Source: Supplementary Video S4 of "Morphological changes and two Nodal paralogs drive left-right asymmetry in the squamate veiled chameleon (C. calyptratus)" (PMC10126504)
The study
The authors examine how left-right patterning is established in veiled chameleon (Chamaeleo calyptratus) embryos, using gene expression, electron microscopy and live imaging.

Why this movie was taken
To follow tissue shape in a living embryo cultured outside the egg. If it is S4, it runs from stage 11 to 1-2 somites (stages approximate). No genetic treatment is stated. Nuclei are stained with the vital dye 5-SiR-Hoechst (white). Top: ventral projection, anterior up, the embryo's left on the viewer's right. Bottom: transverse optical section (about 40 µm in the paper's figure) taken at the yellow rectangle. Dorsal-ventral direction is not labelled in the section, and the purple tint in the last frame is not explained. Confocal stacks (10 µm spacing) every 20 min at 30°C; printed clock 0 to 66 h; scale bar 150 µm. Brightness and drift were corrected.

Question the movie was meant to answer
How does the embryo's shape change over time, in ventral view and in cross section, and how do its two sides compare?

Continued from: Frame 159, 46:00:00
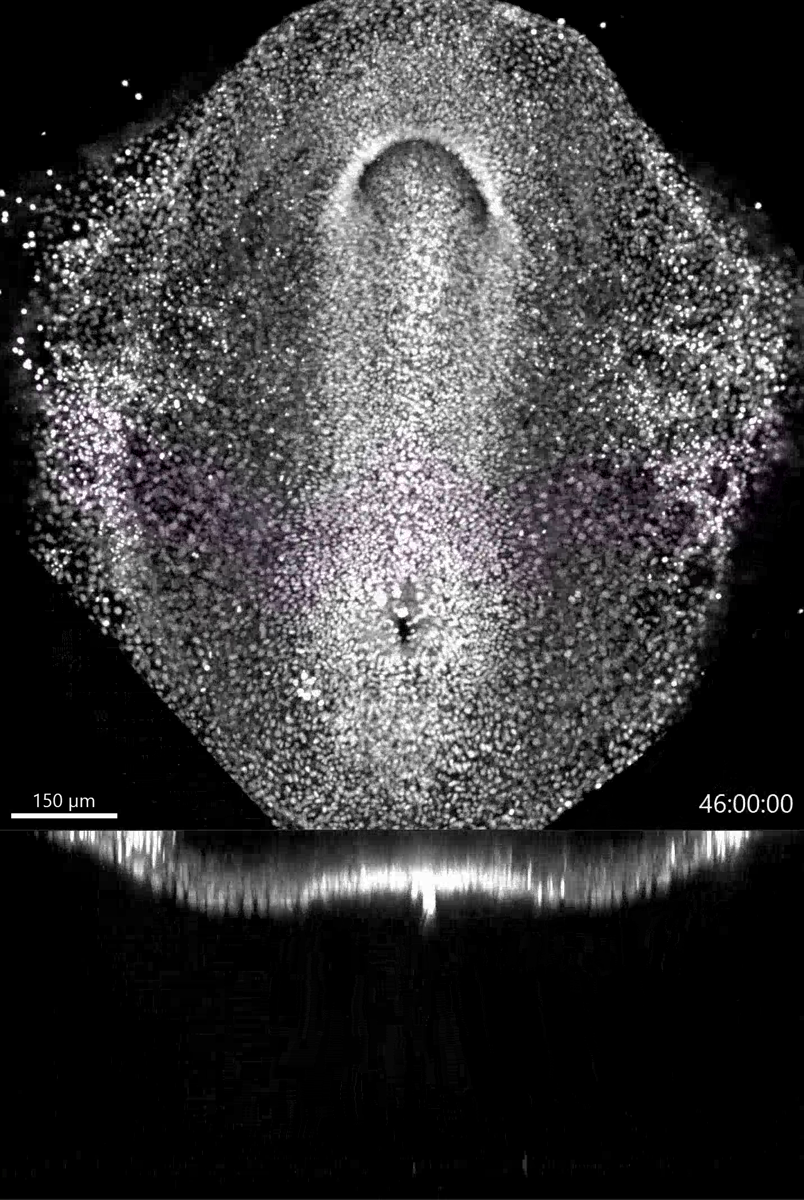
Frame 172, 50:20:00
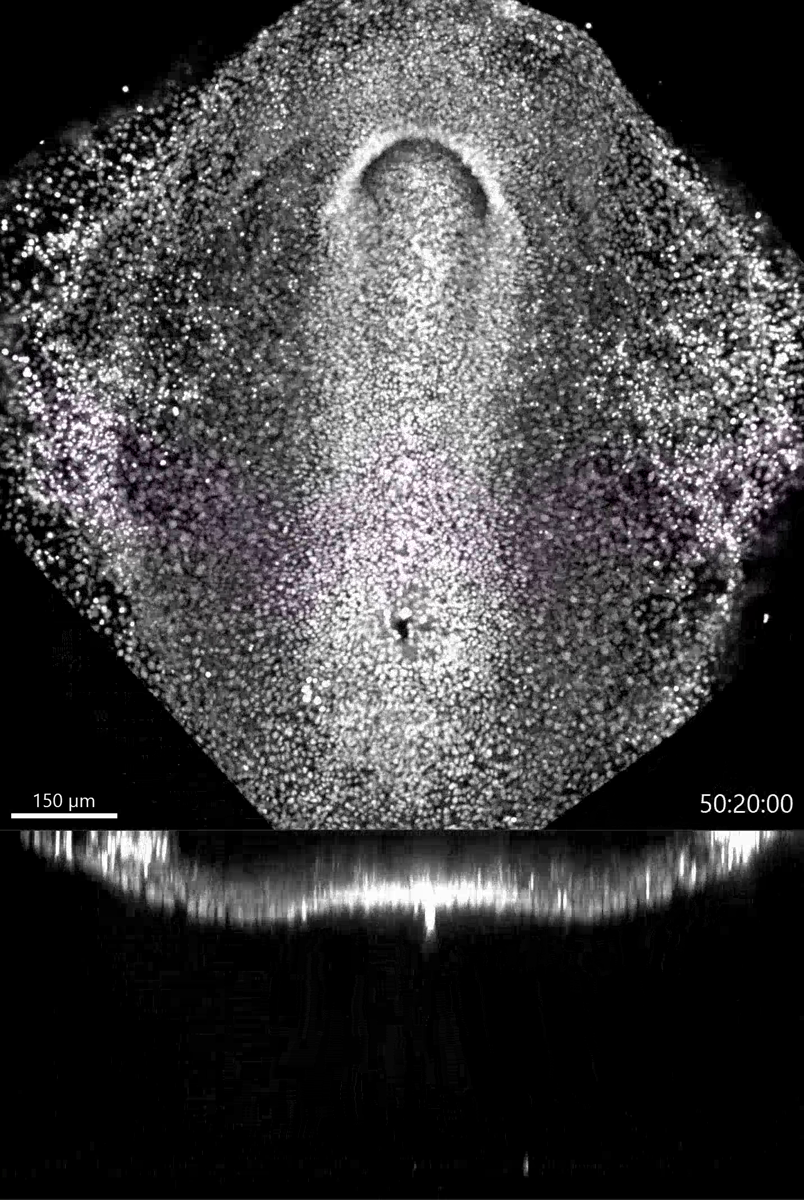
The embryo keeps its form, still with no somites, while the sheet flattens and settles. In section the midline and both troughs sink gradually and by similar amounts, nearly preserving the shallow arch, and more of the lateral sheet comes into view on both sides. Nuclei far out on both flanks also move slightly outward, which supports real flattening or spreading in addition to sinking. The troughs remain nearly level, so no left-right difference is emerging in the section. The midline projection persists.

Beside the head, a faint oblique crease becomes visible on the embryo's right by about 48 h, with nothing comparable at the mirrored position on the left. It could be an early lateral fold or a wrinkle in a spreading sheet. The head-fold arch and its dense rim hold their position, and the advance of axial nuclei toward it slows to about 10 µm.

The probable blastopore stays open but continues to shrink, and the sparse patch just ahead of it fills in as bright compact cells there are lost. Surrounding cells may be closing in around the opening, although a shift in depth could add to this. The displaced clump is spread into separate bright nuclei and barely moves, again giving no sign of flow.

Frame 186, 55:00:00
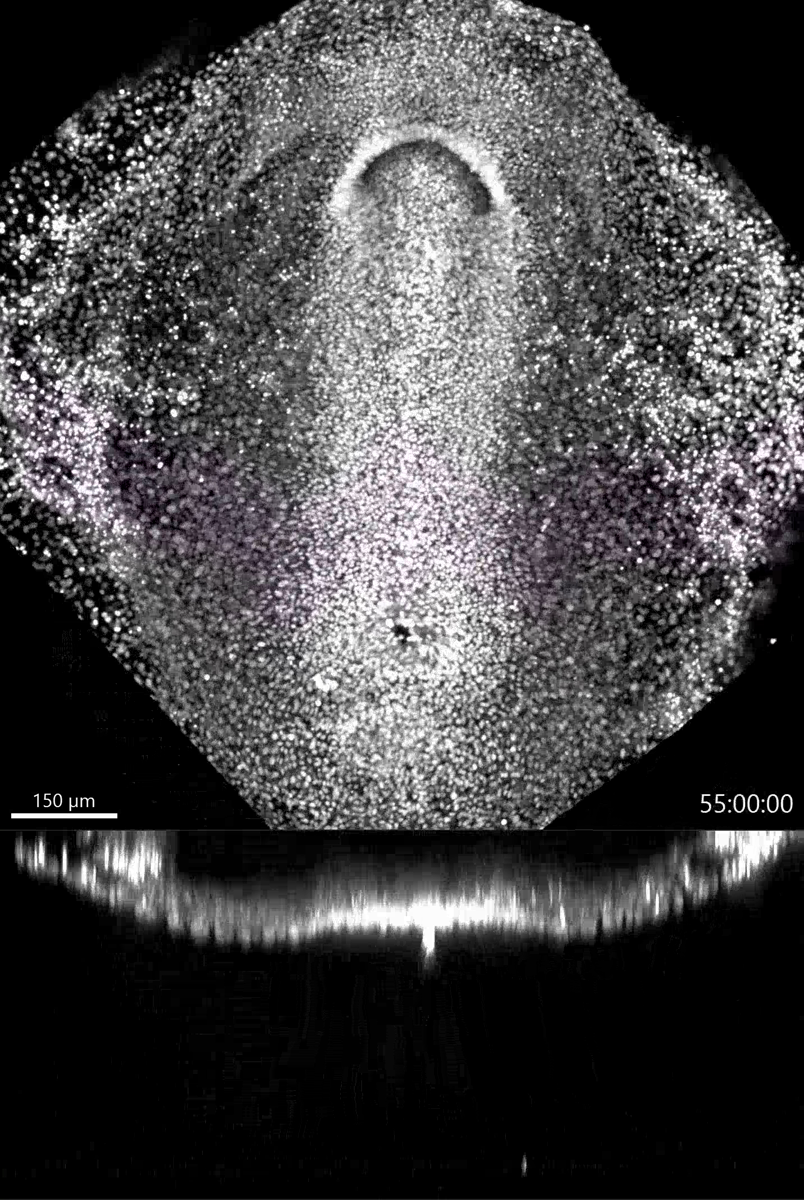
The embryo keeps its overall form, with no clear somites, while local tissue order sharpens. The head fold's arch holds its position, but its rim becomes thicker and denser, and the packed axial tissue behind it is more sharply set off from the flanks. Cells probably continue to gather under the fold, although sinking into better focus could add to the effect. The oblique crease on the right of the head becomes clearer and longer, still without an equal partner on the left.

The probable blastopore's slit shrinks to a small hole beside a dimmer patch extending to the embryo's left, encircled by elongated, radially arranged nuclei. Cells converging on the opening or sloping into it would fit; full closure is not shown.

The clump creeps forward and toward the midline by about 20 µm and becomes compact again, so its cells still cling together. Nuclei beneath it barely move, and this further reversal argues against steady flow.

In section, midline and troughs sink steadily together. The midline projection sinks with them, so it probably belongs to the tissue or adheres to it. The troughs stay nearly level, while the left trough is becoming too shallow to separate from the midline.

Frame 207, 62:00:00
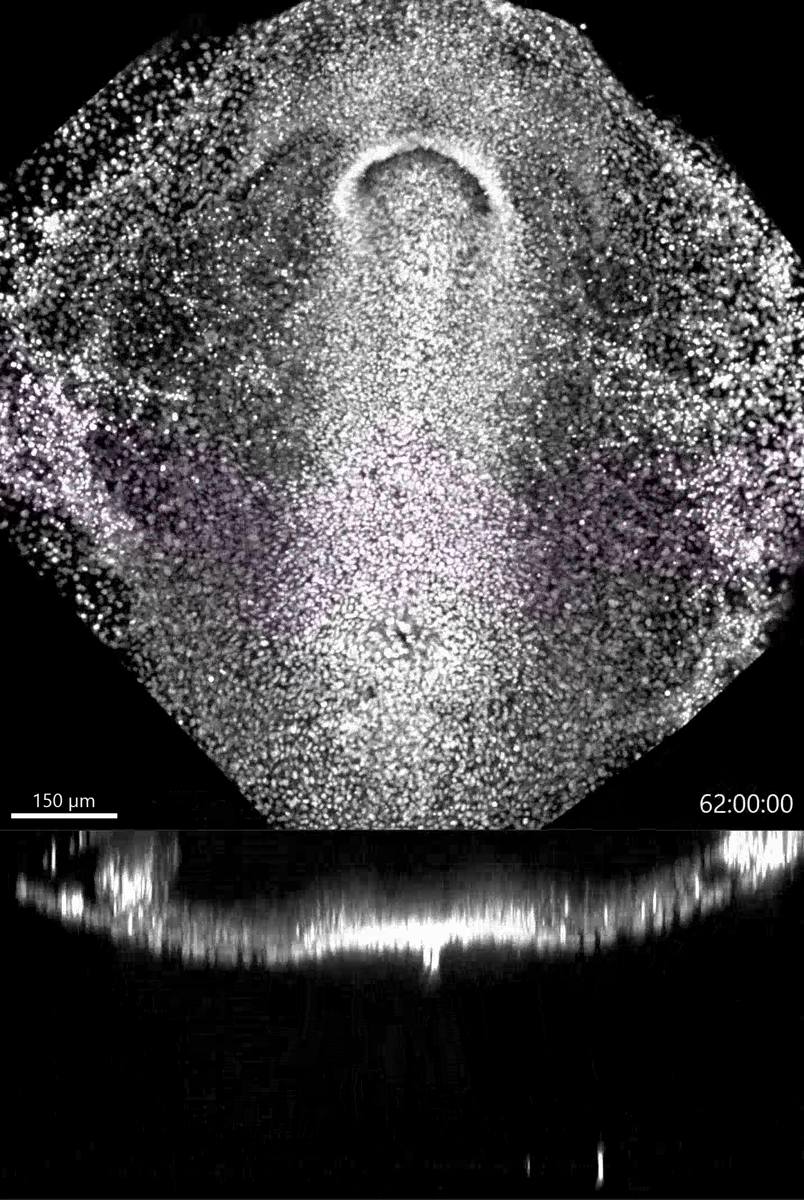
The embryo goes on settling, still without distinct somites, and its head-fold arch now shifts backward by about 13 µm over axial tissue that is nearly still. This could be a backward advance of a forming foregut entrance, but the step is only one or two nuclei long and sinking could mimic it. The gap to the blastopore hardly changes, because the opening's centre also moves back. The right-hand head crease sharpens and reaches toward the arch. A narrow, denser midline strip behind the arch stands out a little better, perhaps notochord or other axial tissue.

The clump beside the blastopore fades by 57 h 20 min, reappears at about 58 h, and by 59 h 20 min lies directly behind the opening, nearly 50 µm closer to the midline; it is gone by about 60 h. Cells lifting off and settling again would explain this, supporting loosely held, probably dying material. The opening narrows further, with bright nuclei partly bridging it and no clear closure.

In section, the floor sinks gradually, keeping the midline projection, but the sides diverge: the left trough disappears and the right one again lies lower, by about a quarter of the starting offset. The embryo's far right margin also drops more than the left and reveals an overlapping, crowded layer, probably outer sheet folding on itself. A returning tilt of the whole embryo explains both better than patterned asymmetry.

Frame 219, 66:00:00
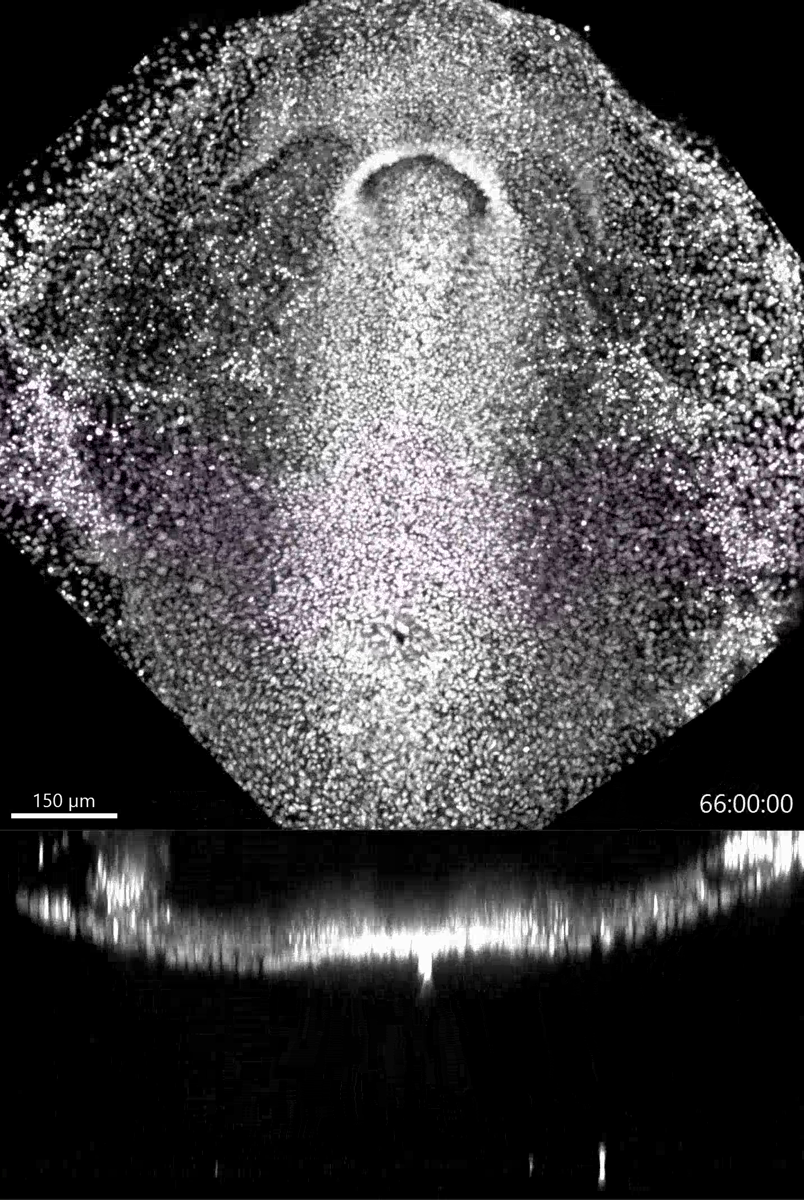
The embryo ends the recording still settling and refining its head, with no distinct somite boundaries even though the stage match would predict one or two. The head-fold arch moves back by about another 9 µm while axial nuclei behind it and the blastopore stay still, so it now edges closer to the opening. A second small step in the same direction makes a slow backward advance of a forming foregut entrance more plausible, but continued sinking could still mimic it. The curved crease beside the arch is at its clearest on the embryo's right, with only a weaker line farther out on the left, possibly lateral head folds; unequal tilt or depth could explain the difference.

The bright nuclei bridging the blastopore clear by about 64 h, leaving a small, open hole ringed by radially arranged nuclei, so it has narrowed without closing.

In section, midline and both sides sink slightly together, keeping the midline projection. The floor is no longer a symmetric arch: it slopes gently down toward the embryo's right, with no separate left trough, and the right margin's overlapping layer persists. The offset is stable over this interval and about a quarter of the starting tilt, so it is a small difference that whole-embryo tilt can explain.

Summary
A reptile embryo forms its body from a sheet: cells move inward at the blastopore, gather along the axis, and the sheet then folds at the head. At 0 h this embryo had an unfolded neural plate and a V-shaped head depression. Until about 17:40 nuclei on both flanks moved toward the midline while axial nuclei moved apart toward head and tail, which fits convergent extension; the lengthening slowed afterwards and had nearly stopped by 62 h. The depression became a transverse slit by 12 h, a horseshoe with side grooves by 17:40 and a compact, dense-rimmed crescent by 36:40. This is probably the head fold and early foregut entrance. From about 20 h the arch nearly held its place while axial nuclei slid forward to its rim, so it advanced over the tissue; after about 58 h the arch itself shifted back slightly. The probable blastopore was clearly exposed as a slit about 65 µm long by 20 h, then narrowed from about 33 h to a small hole ringed by radially arranged nuclei, without closing. In section, the floor rose until about 38 h, then sank, through relaxation, settling or movement of the whole embryo in depth. No distinct somites appeared by 66 h.

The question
The movie answers this partly. Shape change is clear: the head folds (0:00, 17:40, 36:40) while the section goes from a tilted, steep-sided trough to a shallow medial arch (17:40 to 50:20), then to a gently sloping floor without a left trough by about 60 h. The sides look broadly similar. The embryo's right starts lower, keeps about a quarter of that offset from 8 to 22 h, becomes level by 36 to 38 h, and sits lower again by about the same quarter at 62 to 66 h. This reversible offset fits tilt or settling better than patterned asymmetry. The left flank moved farther toward the midline than the right in the first 17 h, but in another embryo recorded for the same study the right moved farther at first, so no consistent side bias is shown. That embryo also kept its two-troughed arch to the end, so loss of the arch here may be particular to this specimen. Later the flanks extend beyond the recorded volume. Medial nuclei at the section plane moved only about 25 µm along the axis, so nearly the same medial tissue was compared throughout.

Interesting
First, the blastopore narrows mainly because its front edge moves back while its rear edge holds, within radially arranged, elongated nuclei. Cells may be rolling over the front lip, converging on the opening or sloping into it. The narrowing is fairly certain; the mechanism is not. Membrane labelling, cell tracking and actomyosin imaging or inhibition could separate these.

Second, a bright clump beside the blastopore moves backward, forward, backward and to the embryo's right, then forward and toward the midline. It fades at about 57 h, reappears for an hour or two nearer the midline, and is gone by 60 h. It outpaces or opposes the nuclei around it, so the tissue does not carry it. It is probably dying cells, loosely attached. The halting path is clear, but cell death is only moderately likely. A caspase reporter would test death; surface beads would test whether fluid moves it.

Third, a curved crease beside the head arch appears on the right by about 48 h and is still clearer there than on the left at 66 h. It could be an early asymmetric lateral fold or unequal tilt. No comparable crease was evident in the other embryo, so confidence in real asymmetry is low. Several embryos imaged in three dimensions, levelled computationally and mounted in opposite orientations would test it.

